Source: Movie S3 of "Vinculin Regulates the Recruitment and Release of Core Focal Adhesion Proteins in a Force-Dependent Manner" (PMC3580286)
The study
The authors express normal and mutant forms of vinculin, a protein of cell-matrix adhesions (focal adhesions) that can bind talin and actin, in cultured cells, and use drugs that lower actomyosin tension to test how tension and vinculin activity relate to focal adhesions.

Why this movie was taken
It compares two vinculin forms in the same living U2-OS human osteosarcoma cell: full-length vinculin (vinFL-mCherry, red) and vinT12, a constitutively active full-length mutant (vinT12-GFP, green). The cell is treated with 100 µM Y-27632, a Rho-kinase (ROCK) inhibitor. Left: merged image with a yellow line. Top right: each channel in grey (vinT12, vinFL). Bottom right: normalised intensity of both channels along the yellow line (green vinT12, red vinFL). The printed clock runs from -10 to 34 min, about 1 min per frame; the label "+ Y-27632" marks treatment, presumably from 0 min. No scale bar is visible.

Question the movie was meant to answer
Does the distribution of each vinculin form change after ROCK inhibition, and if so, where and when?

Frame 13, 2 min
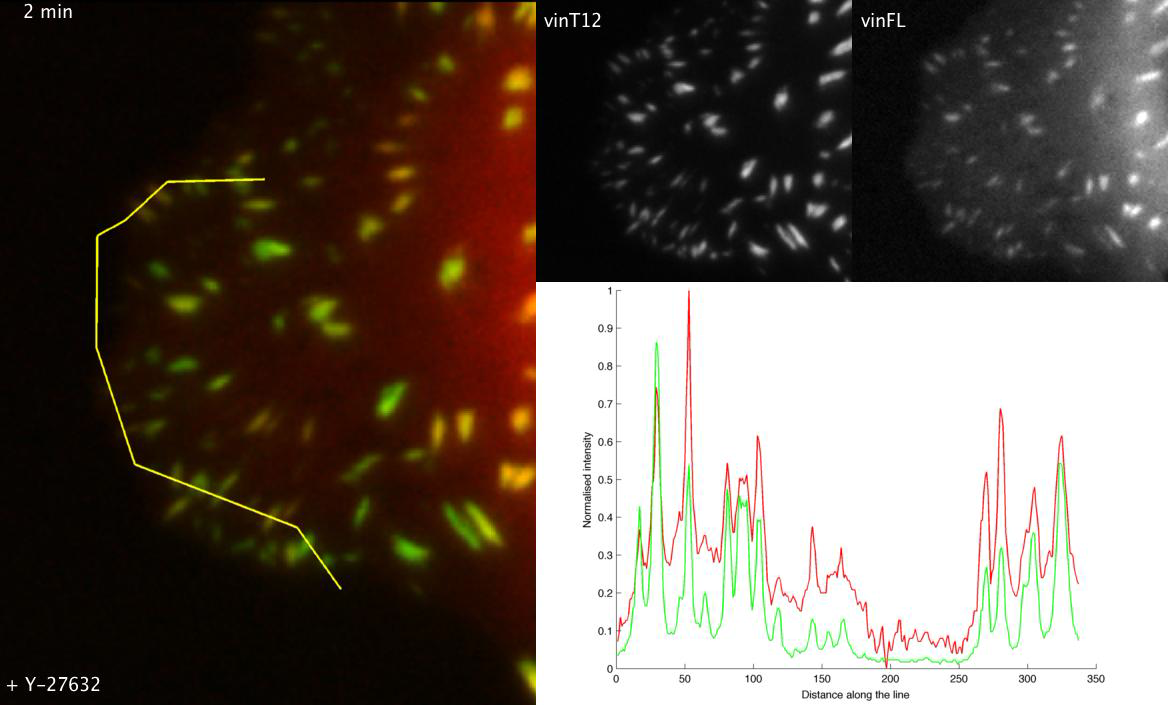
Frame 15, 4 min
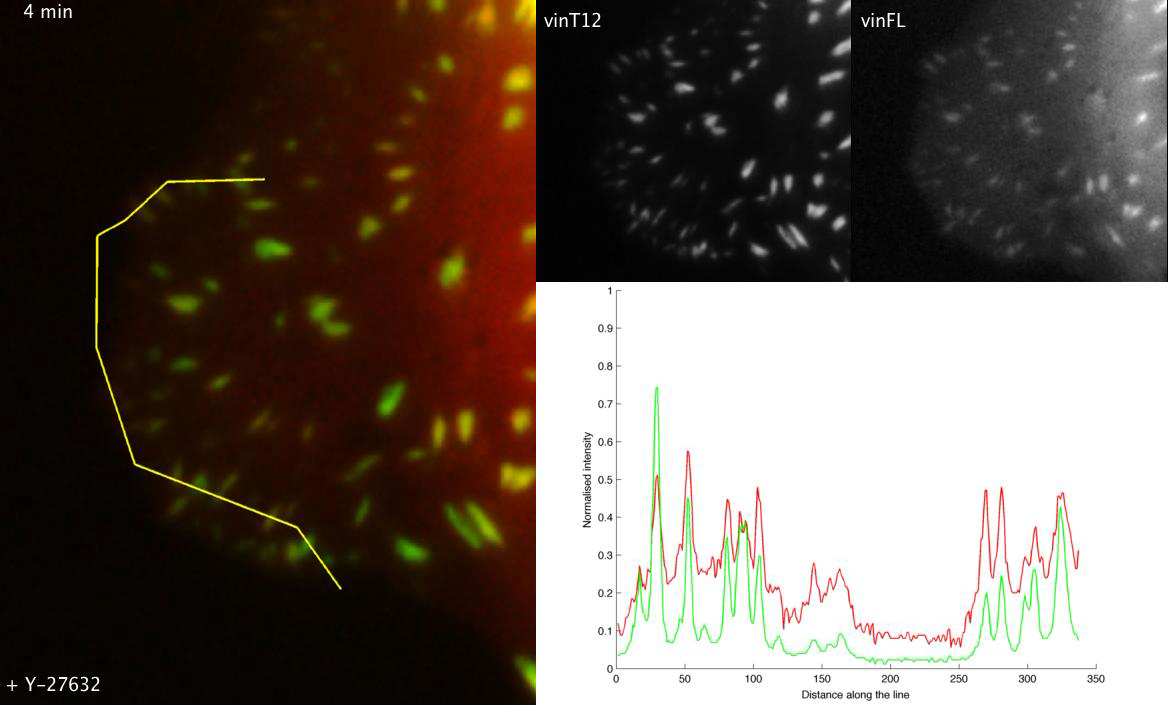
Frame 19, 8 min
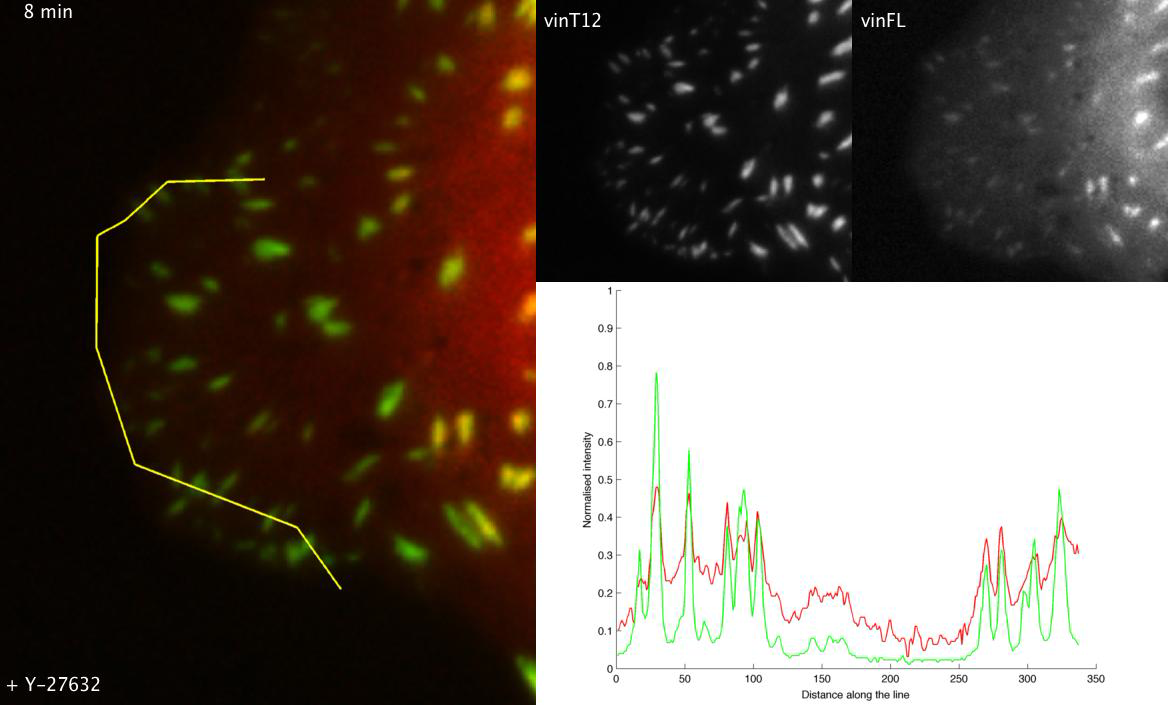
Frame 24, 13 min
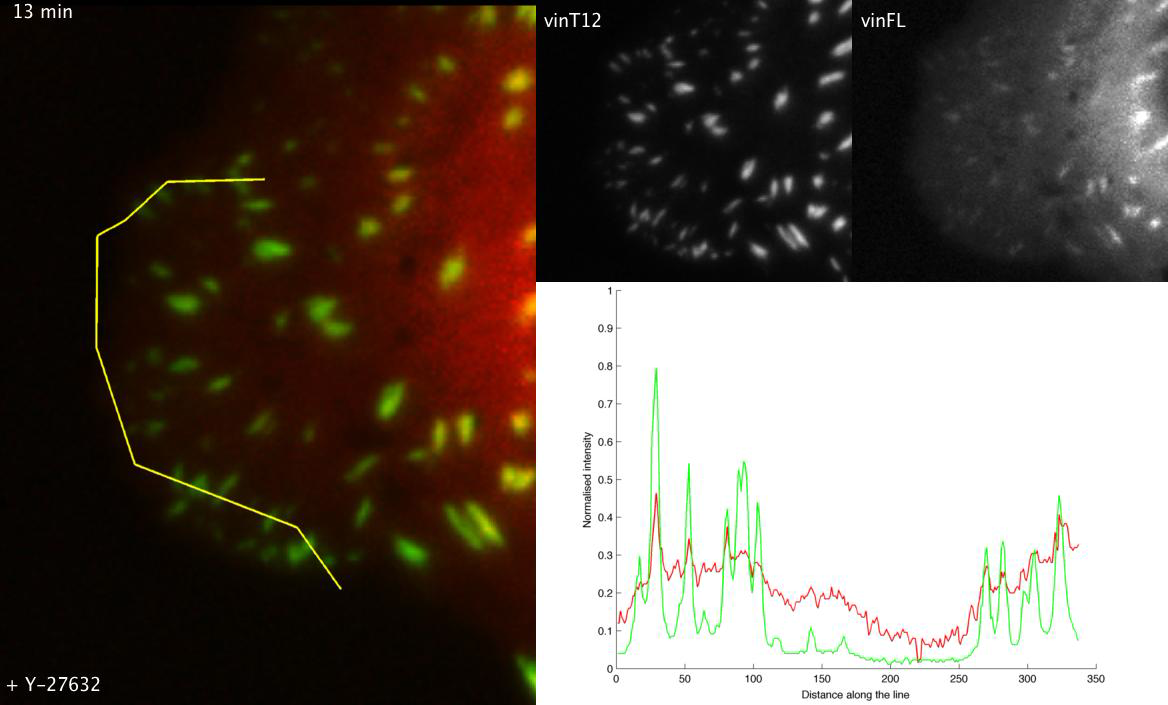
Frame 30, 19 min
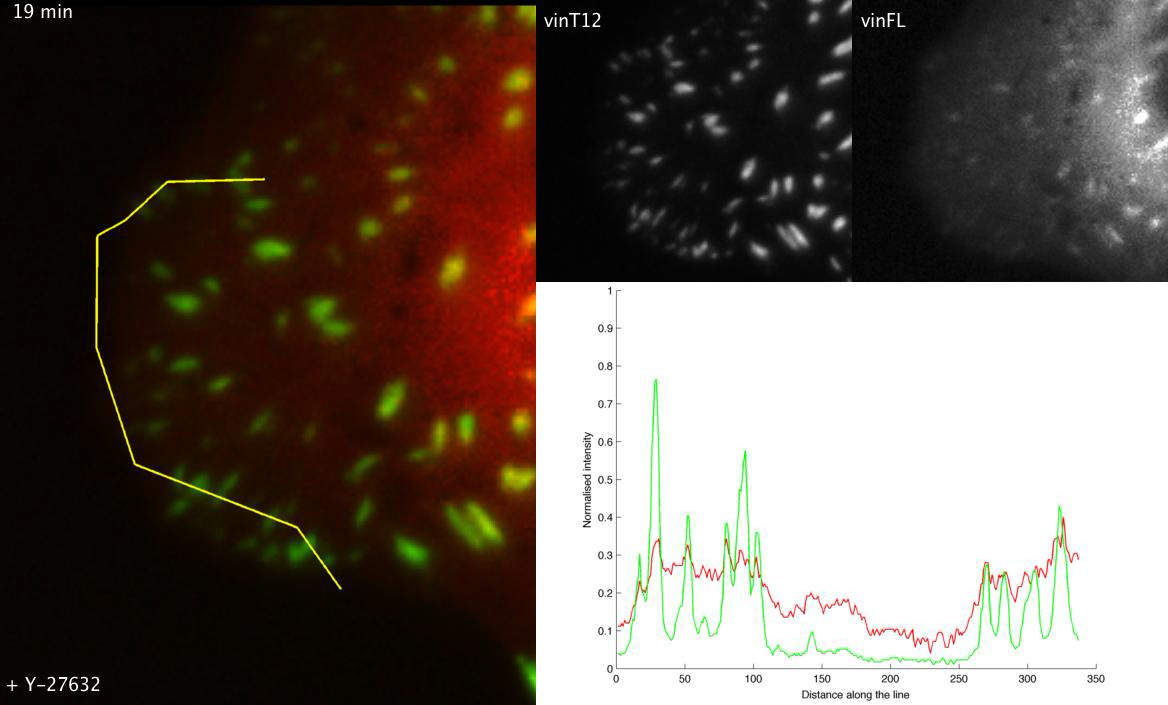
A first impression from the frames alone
Constitutively active vinT12 is retained in large adhesions but lost from the smallest ones, with a step just after ROCK inhibition. Seen: large adhesions keep nearly all of their vinT12 and their positions. Many of the faintest marginal adhesions lose a large part of theirs around 3-4 min and do not recover, on top of slow turnover before the drug. Background: the mutant needs little tension to stay open, so uniform retention was expected. Inference: open vinculin may be insufficient below some number of talin-integrin links, so small adhesions still need tension, or a ROCK effect independent of vinculin, to survive.

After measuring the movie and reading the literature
Active vinculin also leaves small, faint adhesions
In the one cell filmed, a vinculin mutant said to resist loss of tension dropped sharply from the faintest adhesions 2 to 4 minutes after a tension-lowering drug while bright adhesions barely changed, and the faint adhesions that remained were then stable.

This is one cell, without a vehicle control, raw intensities or a second adhesion marker, and the only other vinT12 movie under this drug, at low resolution, does not repeat it. Those limits come first.

The source paper uses vinculin T12, whose head-tail lock is weakened, to show that open vinculin holds adhesions together without actomyosin tension. The first reader saw faint adhesions lose it anyway. That is in the pixels: 17 of 23 of the faintest adhesions lost over half their vinT12, against 0 of 26 of the brightest. Most of the loss comes between 2 and 4 min, and the authors' own line trace shows it.

The movie was bleach-corrected by histogram matching, which can make bright objects look stable. It cannot treat two places of equal brightness differently, yet faint adhesions near 18 units fell to 12 while skirts of bright ones stayed at 17-19. Allowing for a 20% false lift, the gradient remains. Focus, drift and dimming of the cell edge appear too small.

Brightness predicts the loss; area does not once brightness is known. Margin position may add something, but the within-class differences are not significant. As displayed, the absolute loss is nearly equal across adhesions, but a 5% error in the correction would remove that equality, so I keep only a brightness-independent component.

Turnover contributes: faint adhesions were already dimming. But 0 of 13 lost over half in a pre-drug interval, 10 of 15 did across the step, and 0 of 8 just after. Stability after the pulse weakens a simple rule that adhesions with few links need tension, although survivors could be a selected subset. Small vinT12 spots in drug-treated fixed cells (Fig S2B) also speak against that rule.

Full-length vinculin falls at the same frames. This fits a drug effect, but also a disturbance on adding medium, and mid-bright adhesions partly rebound. My inferred reading, about 0.55, is that ROCK inhibition removes a tension-dependent part of vinT12 or dissolves immature adhesions. These cannot be separated here.

The paper plots the loss without describing it: in Fig 3B small peaks shrink while the legend says stable. In Fig 1C area falls to about 65%, but number stays near 90%, which fits only in part. Others report complete stabilisation by T12 on average and longer-lived adhesions after ROCK inhibition. I found no size-resolved account. It is a modest qualification of a known result.

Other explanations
1. Ordinary turnover without replacement (0.2, overlaps with the best reading): faint ones were already at 0.67-0.71 over 8 min before the drug, and mid-contrast detections fell 32 to 22. Against as sole cause: the jump to 10 of 15; pre-drug rate barely predicts the step (partial 0.2).
2. Disturbance by medium addition, focus, illumination or edge lifting (0.15). For: partial rebound by frame 21, dip of the green histogram near frame 15, loss in both channels together. Against: margin cytoplasm nearly steady, sharpness within a 1-px blur, faint class stays down. Not excluded without a vehicle control.
3. Histogram matching or display scaling (0.05 as sole cause of the gradient): equal-intensity flanks argue against it and a 20% rescale leaves the gradient. It does make bright-adhesion retention and the shape of absolute loss unreliable.
4. vinFL signal in the green channel (0.03): vinT12:vinFL ratio does not predict retention (rho 0.02).
5. Regression to the mean from selection (0.02): cohorts chosen the same way at other times do not show the drop.

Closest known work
Nearest: PMC3580286, the source (opened): the loss is plotted in Fig 3B but described as stable. New here is only the per-adhesion brightness dependence, the 2-4 min timing and the stability afterwards, in one cell.
- PMC5807537 (opened): T12 'completely stabilized' adhesions in 10 uM Y-27632, mean intensity in MEFs; no brightness classes in passages read.
- PMC3767655 (opened): Y-27632 in HeLa, peripheral and central adhesions scored separately, proteins leave at distinct rates; not T12.
- PMC12386929 (opened): Y-27632 in U2OS dims and shrinks adhesions and lengthens their life; resembles the stability after the pulse; no active mutant in passages read.
- PMC8009661 (opened; abstract): vinculin and talin in nascent adhesions under minimal load; no T12 or ROCK test found.
- PMC4491829 (abstract only): vinculin tension-area relation differs with adhesion size; not a drug test of T12.

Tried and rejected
- Blur simulation, cytoplasm check, flank control, channel ratio, cohorts: none explains the step alone.
- Area as driver: nothing left after brightness and distance.
- Constant absolute loss: not robust to unknown rescaling, withdrawn.
- Margin position as a separate cause: trend only.
- Background texture as the source of late 'stable' faint spots: restricting to the left lobe and to pre-drug positions kept the result, with small numbers.
- Repeats in Movies S1 and S2: not seen. Scripts in checks failed and were rerun.
- Literature searches: no size-dependent loss of vinT12 in titles or abstracts.

